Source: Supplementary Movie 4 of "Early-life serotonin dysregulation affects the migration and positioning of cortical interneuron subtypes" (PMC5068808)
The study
The authors ask whether early-life deficiency of the serotonin transporter (SERT) affects cortical interneurons derived from the caudal ganglionic eminence. They compare control mouse embryos, embryos exposed to the SERT inhibitor fluoxetine from E14.5 through a pellet in the mother, and SERT-knockout embryos.

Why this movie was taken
It is one of the confocal time-lapse recordings of E17.5 cortical slices used to follow migrating interneurons. GAD65-GFP (white on black) preferentially labels these cells. Frames are maximal projections of image stacks. One panel; printed clock 0 to 8 h. Horizontal lines bound the marginal zone (MZ, red, top), cortical plate (CP, yellow) and intermediate zone (IZ, blue, bottom). Cyan arrowheads mark cells chosen for tracking; cyan circles joined by lines are added track paths. An open cyan rectangle at top left is unexplained, possibly a scale bar; its length is not given. Unsure: the caption gives no condition. The label reads only GAD65-GFP; cyan tracks might mean fluoxetine (blue in the figures), but control is possible.

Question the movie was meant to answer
How do labelled interneurons move in each of the three zones over 8 h, and does this differ with SERT condition?

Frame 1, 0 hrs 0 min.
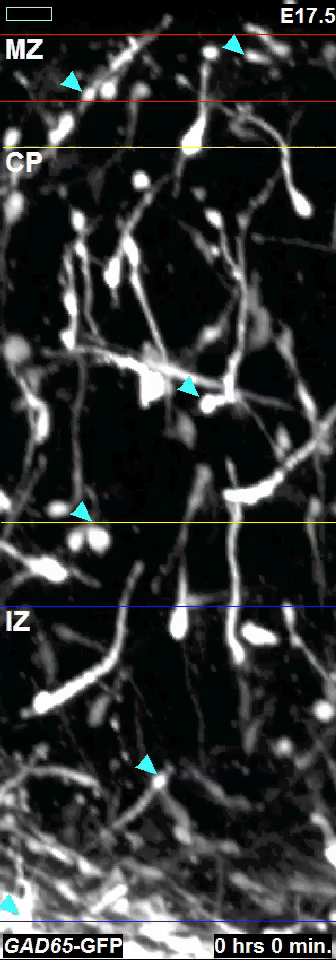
These are young inhibitory interneurons, mostly from the caudal ganglionic eminence, moving through a slice of E17.5 cortex. In other work, such cells arrive tangentially in deep and superficial streams, then turn radially into the cortical plate. Each extends a leading process that branches and samples guidance cues; the nucleus then follows in jumps, pulled by microtubules and pushed by actomyosin contraction at the rear. Excess serotonin has been reported to slow these cells through the 5-HT6 receptor, so losing SERT, which clears serotonin, could alter their movement. This movie's condition is not stated, so it cannot by itself test that effect.

At time zero, GAD65-GFP cells occupy every zone and many have migratory shapes. Deep in the IZ they form a dense mat of mostly tangential or oblique processes, probably the deep stream. In the CP, many processes run radially, though some cross it sideways. Near the top of the IZ, one cell's thick process bends from oblique to radial toward the pia, suggesting a turn toward the plate. Two rounded cells just beneath the CP show little process; they may be pausing, or their processes may be dim or out of the imaged depth. Shape suggests heading, but only later frames can show movement.

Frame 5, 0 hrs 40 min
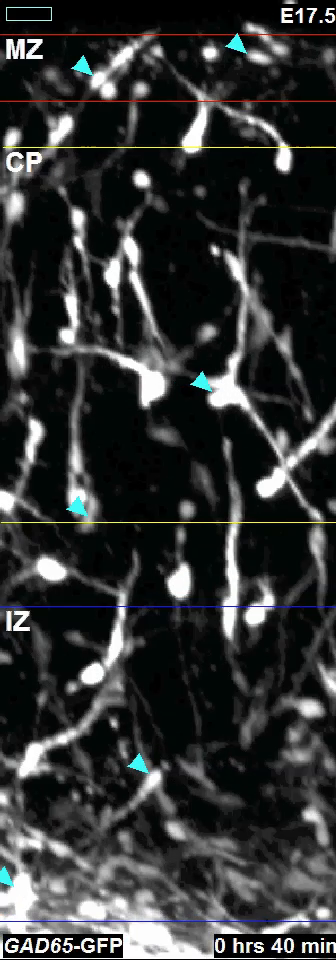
The interneurons are now visibly migrating, and not in step. At the IZ border, the radial teardrop cell completes one nuclear jump: its soma stretches into the leading process and moves toward the pia over about 20 minutes, then rounds up and nearly stops. Meanwhile its sideways branch breaks up and disappears. This fits the pull-and-push cycle, with the losing branch probably withdrawn once a direction is chosen.

The bent cell confirms the suspected turn: its soma follows its process from oblique toward radial while the tip thins, and another cell comes up behind it, perhaps along a similar route. High in the CP, a soma rises along its curved process toward the MZ. The tracked mid-plate cell instead moves sideways to a branch point, so entering the plate does not commit every cell to a radial path.

The tracked rounded cell beneath the CP climbs to its border and dims, probably by changing depth, so it was not simply paused. Tracked MZ cells move little.

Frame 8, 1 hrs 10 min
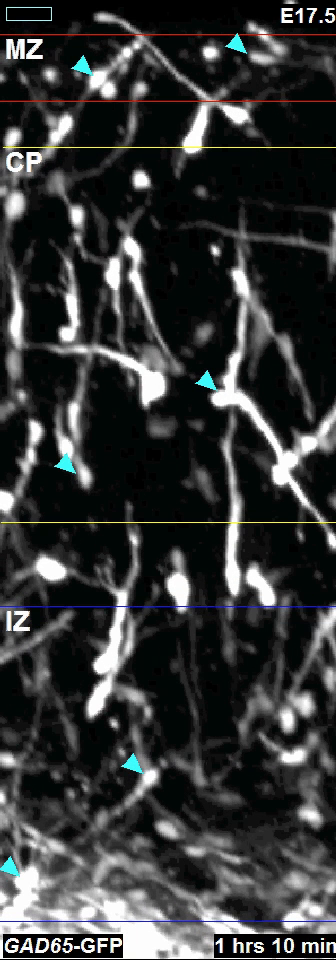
The turning stream at the top of the IZ keeps working as a shared route. The trailing interneuron runs fast along the bend, its soma alternately stretching and rounding, and ends close behind the cell ahead. That cell barely moves until about 0:50, then elongates into the radial process. Such shape cycling fits repeated nuclear jumps; whether the cells contact each other or follow the same substrate is unresolved.

Nearby, a radial cell climbs more steadily out of the IZ as its leading process advances across the lower CP and reaches the tracked mid-plate soma by 1:00. The tracked lower-plate cell also ascends, now elongated, supporting real entry into the plate. At the top of the CP, a soma continues up its curved process almost to the MZ, while a tip extends beyond the MZ and bends sideways, possibly this cell's, though a neighbour shares the junction.

The tracked mid-plate soma stays at its branch point, where an oblique, deep-directed segment thickens; this may be its own branch or a second cell touching it. Tracked MZ and IZ cells hardly move.

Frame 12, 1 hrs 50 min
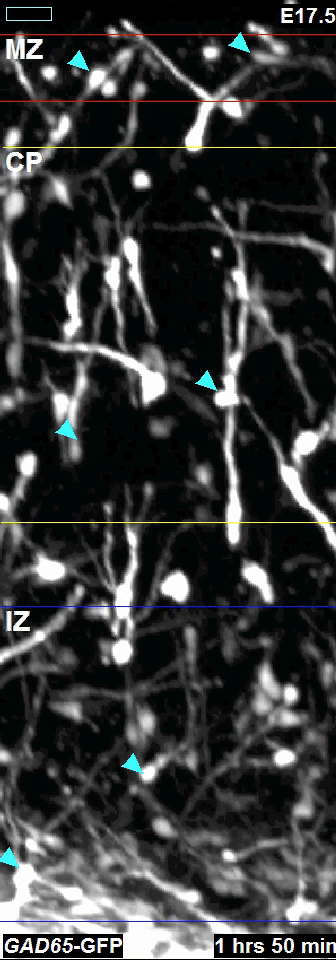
The interneurons in the turning stream now show the two-stroke migration cycle clearly. The trailing cell pauses from about 1:20 to 1:30 while its leading process swells ahead of the soma. By 1:40 the soma has jumped into that swelling, drawing out a thin tail, and it then rounds up. In other work, such a swelling holds the centrosome that helps pull the nucleus forward, while myosin contracts behind. The leader climbs more evenly to the top of the IZ, its branches fanning into the plate.

The neighbouring radial climber pauses to about 1:20, then its soma moves up its long process and starts across the CP border; the rounded cell stays put.

At the top of the CP, the soma waits while its probable tip beyond the MZ extends sideways, then withdraws by 1:50. A branch in the opposite direction becomes clearer, perhaps a change of choice.

The thick oblique segment that touched the tracked mid-plate soma slides deeper as a spindle, leaving only a thread behind, so it is probably another cell travelling away. Tracked MZ cells barely move.

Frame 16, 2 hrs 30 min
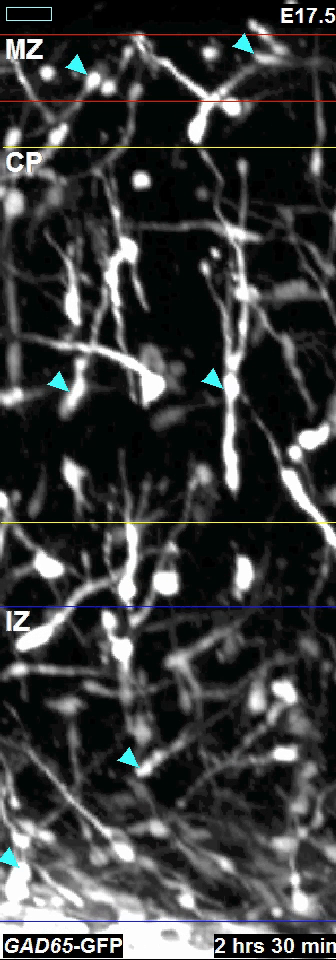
The turning stream gains a third interneuron while the two ahead stay nearly parked. The newcomer's soma enters from the side by 2:20, led by a thick oblique process reaching the leader's level, which strengthens the case for a shared route. A compact swelling slides down from beside the leader until it joins the trailing soma at 2:30, while that soma's link toward the leader fades. Its steady approach suggests a second cell heading deeper, although a branch of the trailing cell is possible.

Beneath the CP, two compact cells repolarize almost in place. One raises fine forked processes toward the plate; the other rotates from oblique to radial, probably re-aiming its motor machinery before travelling.

Traffic in the CP runs both ways: the tracked lower-plate cell draws up gradually while its neighbour descends. The radial climber's soma follows its long leading process across the border and is inside the plate by 2:30, on a line toward the tracked mid-plate soma that the process already reaches.

The tip beyond the MZ extends sideways again, then retracts by 2:20, consistent with repeated probing.

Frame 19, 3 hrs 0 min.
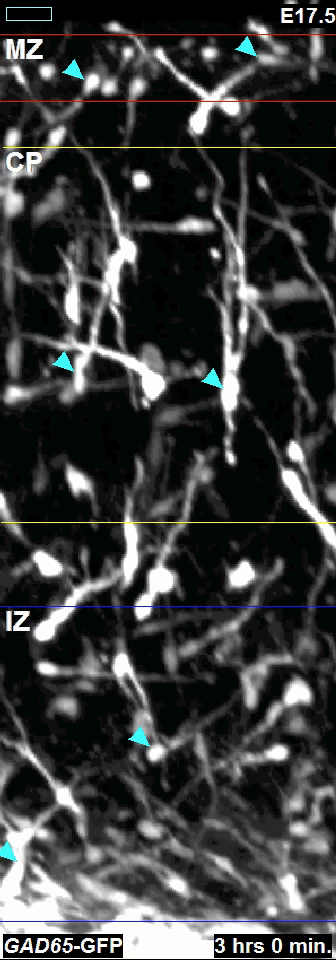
The trailing interneuron in the turning stream commits to a radial route. By 2:40 it fills a thick branch toward the pia, and by 2:50 its apparent soma has moved into it, then slips against the rounded cell beneath the CP. The swelling that had joined it instead slides deeper into the vacated spot, with thin processes reaching toward the tracked IZ cell, as expected of a second cell passing the other way. The leader, parked until about 2:40, stretches toward the CP by 3:00, fitting another nuclear jump.

Deep in the IZ, one cell advances steadily along its long oblique process toward the pia, showing that the mat also feeds superficial traffic. The rounded cell's process now reaches clearly into the CP while its soma waits; its neighbour loses its radial shape without leaving, so that polarization was not sustained.

The radial climber completes its ascent to mid-plate: its soma draws up below the tracked mid-plate soma by 2:50 and rounds up against it by 3:00, leaving a beaded, thinning tail. It has thus travelled from the IZ border to mid-plate in a little over two hours. The tip beyond the MZ probes and retracts again.

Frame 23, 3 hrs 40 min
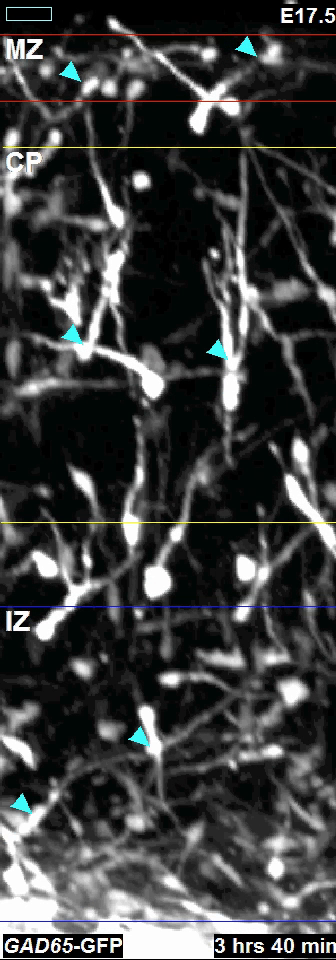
Several interneurons now use the same crossings in the IZ for different headings. Just above the deep mat, the cell that was advancing obliquely jumps along its leading process by 3:20, and its thin tail has detached by 3:30. The tracked cell behind it instead extends an arching process the other way and starts along it by 3:40. Nearby, a tangential soma passes the cell travelling deeper: they meet in an L shape, then separate. The shared scaffold probably permits several routes, with each cell's own polarity choosing among them.

The former leader completes its jump by 3:10, rounds up at the CP border and pauses while its process reaches into the plate. Beside it, the trailing cell's apparent soma disappears against the rounded cell by 3:10, and the combined outline grows by roughly a fifth, probably because two cells overlap. A swelling lies on the pia-directed process above them by 3:30.

A soma high in the CP separates from a shared strand and climbs. In mid-plate, the climber and the tracked soma overlap as one bright body below a forked process; the tracking arrowhead steps to that fork by 3:40, but which soma moved is unclear. Tracked MZ cells barely move.

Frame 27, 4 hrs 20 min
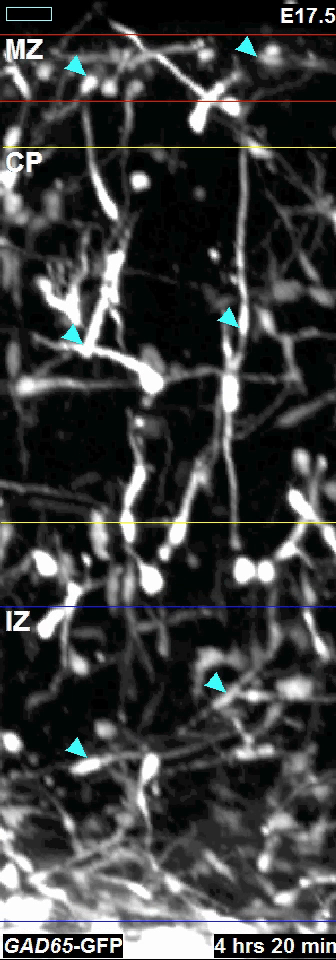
Two interneurons in the IZ leave by separate branches of a crossing, which supports individual polarity steering cells on a shared scaffold. The tracked cell on the arch completes a jump by 4:00: a swelling forms ahead, and the soma moves into it. A second swelling appears by 4:10, and the soma stretches toward it. The other tracked cell waits where it overlaps the descending cell until about 4:00, then runs quickly along the oblique branch toward the pia.

The descending cell shows branch selection: it has two deep-directed branches at 4:00, but by 4:20 one is swollen and the other reduced to a fragment, probably as its traction machinery consolidates on one side.

In mid-plate, the bright body below the fork lengthens a deep-directed process steadily without its soma following, so exploration and nuclear movement are uncoupled. The tracking arrowhead steps to a swelling on the pia-directed process at 4:20, but that swelling was already there by 3:20, so a climb is not shown. Beneath the plate, an oblique cell jumps up beside a rounded one. A second soma emerges from another rounded cell's outline at 4:10 and seems to pass into the swelling ahead by 4:20, so one of two overlapping cells probably moved on. Tracked MZ cells barely move.

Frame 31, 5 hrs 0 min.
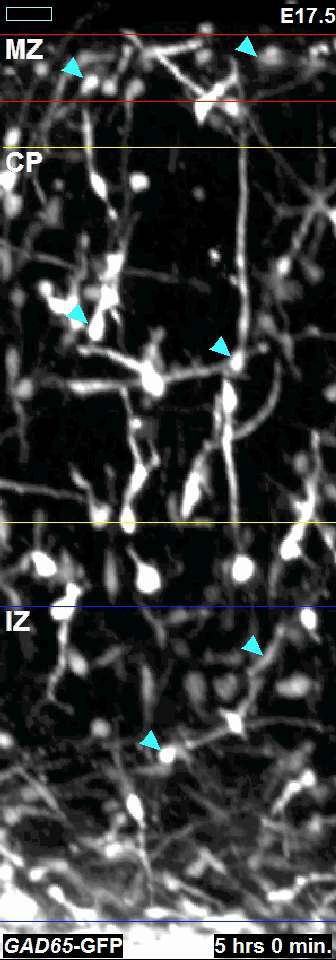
Nuclear jumps now carry interneurons down the routes their processes had marked. In the IZ, the tracked arch cell runs fastest around 4:40, passes the descending cell at their crossing, then slows and rounds up. The descending cell's soma moves deeper along its swollen branch, mostly by 4:40, confirming that the consolidated branch set its heading. Ahead, another soma draws up into a fork leading toward the other tracked cell's pia-directed path.

Beneath the CP, one of two rounded neighbours stretches into its oblique process from 4:40 and reaches the plate border; the other stays. Their different timing suggests each cell controls its own motor cycle.

In the CP, the tracked cell that had entered from beneath the plate climbs away from the neighbouring process by 4:50, so that junction was probably two touching cells. The other CP arrowhead moves deeper at 4:50, from the swelling on the pia-directed process to a bright node where a neighbour's sideways process crosses. The swelling stays in place, so overlap explains this better than a soma reversing. The probe beyond the MZ withdraws into the zone, where a sideways branch persists.

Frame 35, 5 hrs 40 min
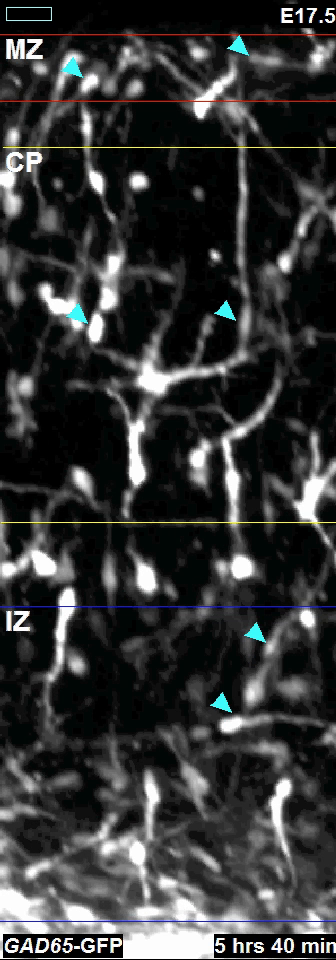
Interneurons at the IZ fork now follow each other without sharing a destination. The cell in the fork climbs its pia-directed branch; the tracked arch cell stretches from 5:10, runs to the same point, then takes the tangential branch and rounds up by 5:40. Contact or a shared substrate may guide cells there, but each cell's own leading process seems to set its exit.

Deep-directed traffic grows: the earlier descending cell steps deeper while another soma slides down a radial process behind it. Nearby, an oblique cell straightens, its soma shifting only slightly as its deep-directed process thickens, probably repolarizing before travel.

In the CP, the bright mid-plate soma finally moves down the process it had extended, stretching at 5:10 and nearing the plate's lower border by 5:40, so the uncoupling I noted was a delay between exploration and nuclear movement. Another soma leaves the plate border upward, and a cell from below crosses into the plate after 5:20, then fans out branches. The mid-plate tracking arrowhead returns at 5:40 to the pia-directed swelling, which had not moved and is dimming, so no climb is shown. The persistent MZ branch withdraws by 5:30; tracked MZ cells barely move.

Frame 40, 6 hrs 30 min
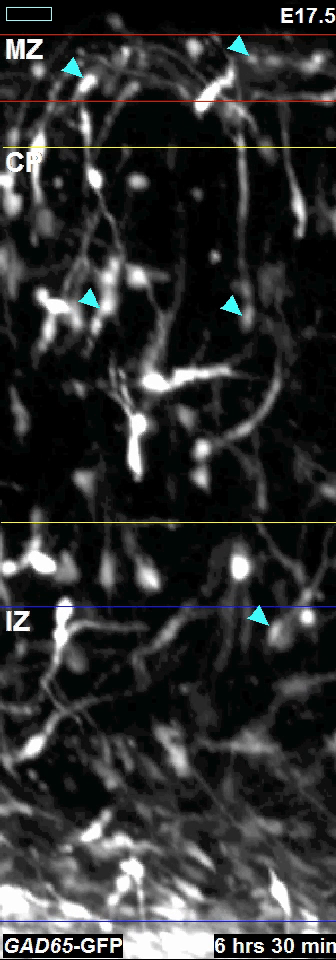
The repolarized interneuron deep in the IZ now travels, supporting my reading that it was preparing to move. Its soma holds until 5:50, while its deep-directed process briefly forks, then elongates into that process. A second swelling lies ahead at 6:10, and by 6:30 the cell is entering the dense mat. A neighbour descends too, mostly by 6:00. The deep stream therefore takes cells back as well as sending them out.

After a pause, the tracked arch cell runs along its tangential branch and leaves the field by 6:30, while the other tracked IZ cell shortens and climbs to the border. Another interneuron enters from the side behind a long process that crosses a parked cell's.

In the lower CP, a spindle-shaped soma separates from the curved strand and descends until it overlaps the rounded cell beneath the plate. Higher up, a bright cell's sideways branch withdraws from the tracked radial cell, so they were probably touching rather than continuous. Tracked MZ cells barely move.

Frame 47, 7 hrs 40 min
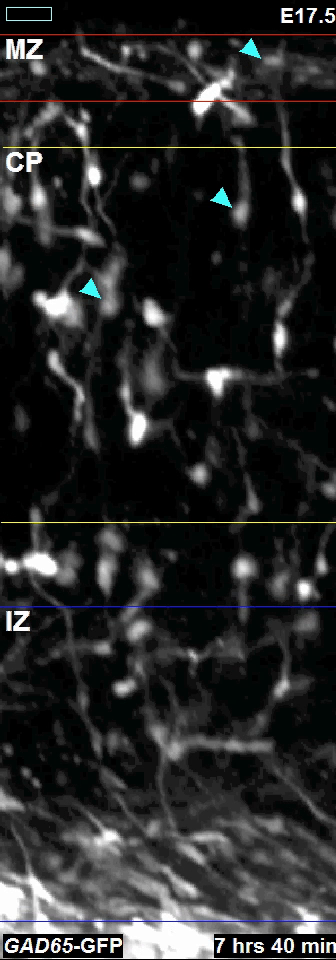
Several interneurons make delayed nuclear jumps along processes they had already laid down. In the CP, a soma waits beside its thick sideways process until 7:00, jumps into it by 7:20, draws out a thin tail and rounds up. A dim radial cell stays behind, so their apparent L was two overlapping cells. Nearby, a soma takes the curved process toward the pia: it is bright and compact at 6:50, then stretches and climbs.

The tracked mid-plate cell makes the largest step of its track: after a slight rise by 7:20, its dim soma crosses about a fifth of the plate's thickness toward the pia by 7:30, along the process it had held for hours, then stops. A neighbouring cell prunes its pia-directed branches to one as its deep segment shortens, perhaps repolarizing.

In the IZ, the bright radial cell at the upper border, probably the stream's third cell, bends into its tangential branch by 7:00, so its climb was not a final commitment. The side-entering cell also runs tangentially, then stops. One tracked MZ soma fades in place between 6:40 and 7:00; its arrowhead then slides sideways along a neighbouring strand and disappears, so real travel is doubtful. The other barely moves.

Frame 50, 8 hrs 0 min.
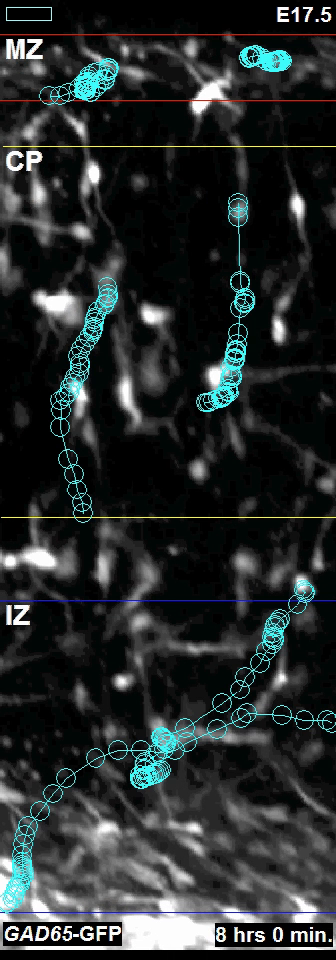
A mid-plate interneuron makes a pia-directed nuclear jump. At 7:40 its soma is compact behind a swollen process; by 7:50 it spans both, and at 8:00 its bright body fills the former swelling, with a thin tail behind. This fits forward pulling combined with rear contraction. A nearby cell instead shortens its pia-directed end and condenses deeper, showing that neighbours still choose opposite directions. The cell that had jumped sideways stays put while its tail thins and disappears, probably by retraction.

The completed tracks, apparently one point per 10 minutes, summarize the zones. IZ cells alternate crowded pauses with long runs, then part at the crossing. CP tracks are mainly radial and rise without a clear reversal, with slow stretches and occasional large steps. MZ tracks remain confined, apart from one late sideways drift that began as that soma faded; perhaps they reflect local exploration. The tracked CP and IZ cells end at least seven times farther from their starting points than the MZ cells. Projection hides depth movement, and with the condition unstated and few cells tracked, these differences cannot be attributed to SERT.

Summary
Young inhibitory interneurons enter the E17.5 cortex by exploring with a branched leading process, after which the soma follows in nuclear jumps. In other work, a swelling that receives the centrosome forms ahead, and rear actomyosin contraction with some microtubule pulling moves the nucleus into it (PMC4396449); the shape changes here fit that, though only GFP is seen. At 0:00, tangential and oblique cells crowd the deep IZ while many CP processes run radially. By 0:40 a cell at the top of the IZ is turning toward the pia, and others arrive by a similar route through 2:30. A swelling forms ahead of one soma at 1:20–1:30, and the soma fills it by 1:40. A radial climber travels from the IZ border to mid-plate between 0:40 and 3:00. From 3:40 to 5:40, tracked IZ cells reach a crossing and leave by different branches. Traffic is two-way: a bright mid-plate soma descends out of the plate (5:10–6:20), and an IZ cell enters the deep mat by 6:30. CP cells climb in steps, one crossing about a fifth of the plate at 7:20–7:30, and a mid-plate cell still jumps at 7:40–8:00. Tracked MZ somata stay local.

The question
The movie answers this partly. It describes movement in each zone, but with the condition unstated and no comparison, it says nothing about SERT. The tracks at 8:00 show it best. The two IZ cells alternate long pauses with runs (3:40–6:50): one runs along the arch and leaves tangentially, the other climbs obliquely to the IZ's upper border. The two CP cells move mostly radially toward the pia without a clear reversal; one marker steps back at 4:50 and forward at 5:40, but it probably changes between overlapping structures. The two MZ cells stay confined, apart from one late drift of doubtful identity. CP and IZ cells end at least seven times farther from their starts than MZ cells. The study's two other tracked recordings, also without a condition on screen, again mix mobile and stationary cells within zones, and in one an MZ cell roams, so confinement here is not a rule. Six tracked cells, hidden depth movement, uncertain identities at overlaps and no stated scale prevent reliable speeds or zone statistics.

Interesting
First, interneurons reuse routes but choose different exits (turning stream, 0:40–2:30; IZ crossing, 3:40–5:40). Shared substrate or contact may guide them while each cell's polarity sets its exit. I am fairly sure of the reuse, unsure of the cause. Sparse two-colour labelling with radial glia and axons marked, plus ablation of a leading cell, would test this.

Second, exploration and nuclear movement are separable. A mid-plate cell's deep process lengthens by 4:20, but its soma follows only from 5:10. The delay may be a decision period; confidence is moderate, because cells overlap. Centrosome and myosin reporters, with local myosin inhibition, could show what releases the soma.

Third, entry into the CP may be reversible. The radial climber reaches the tracked mid-plate soma by 3:00, and their outlines merge; later one bright soma leaves that spot and descends to the rounded cell beneath the plate by 6:20–6:30. Either the climber turned back or a resident left. I am fairly sure that a soma descended, unsure which. Multicolour labelling with three-dimensional imaging would identify it, and laser-cutting the deep process would test whether leaving depends on that branch.

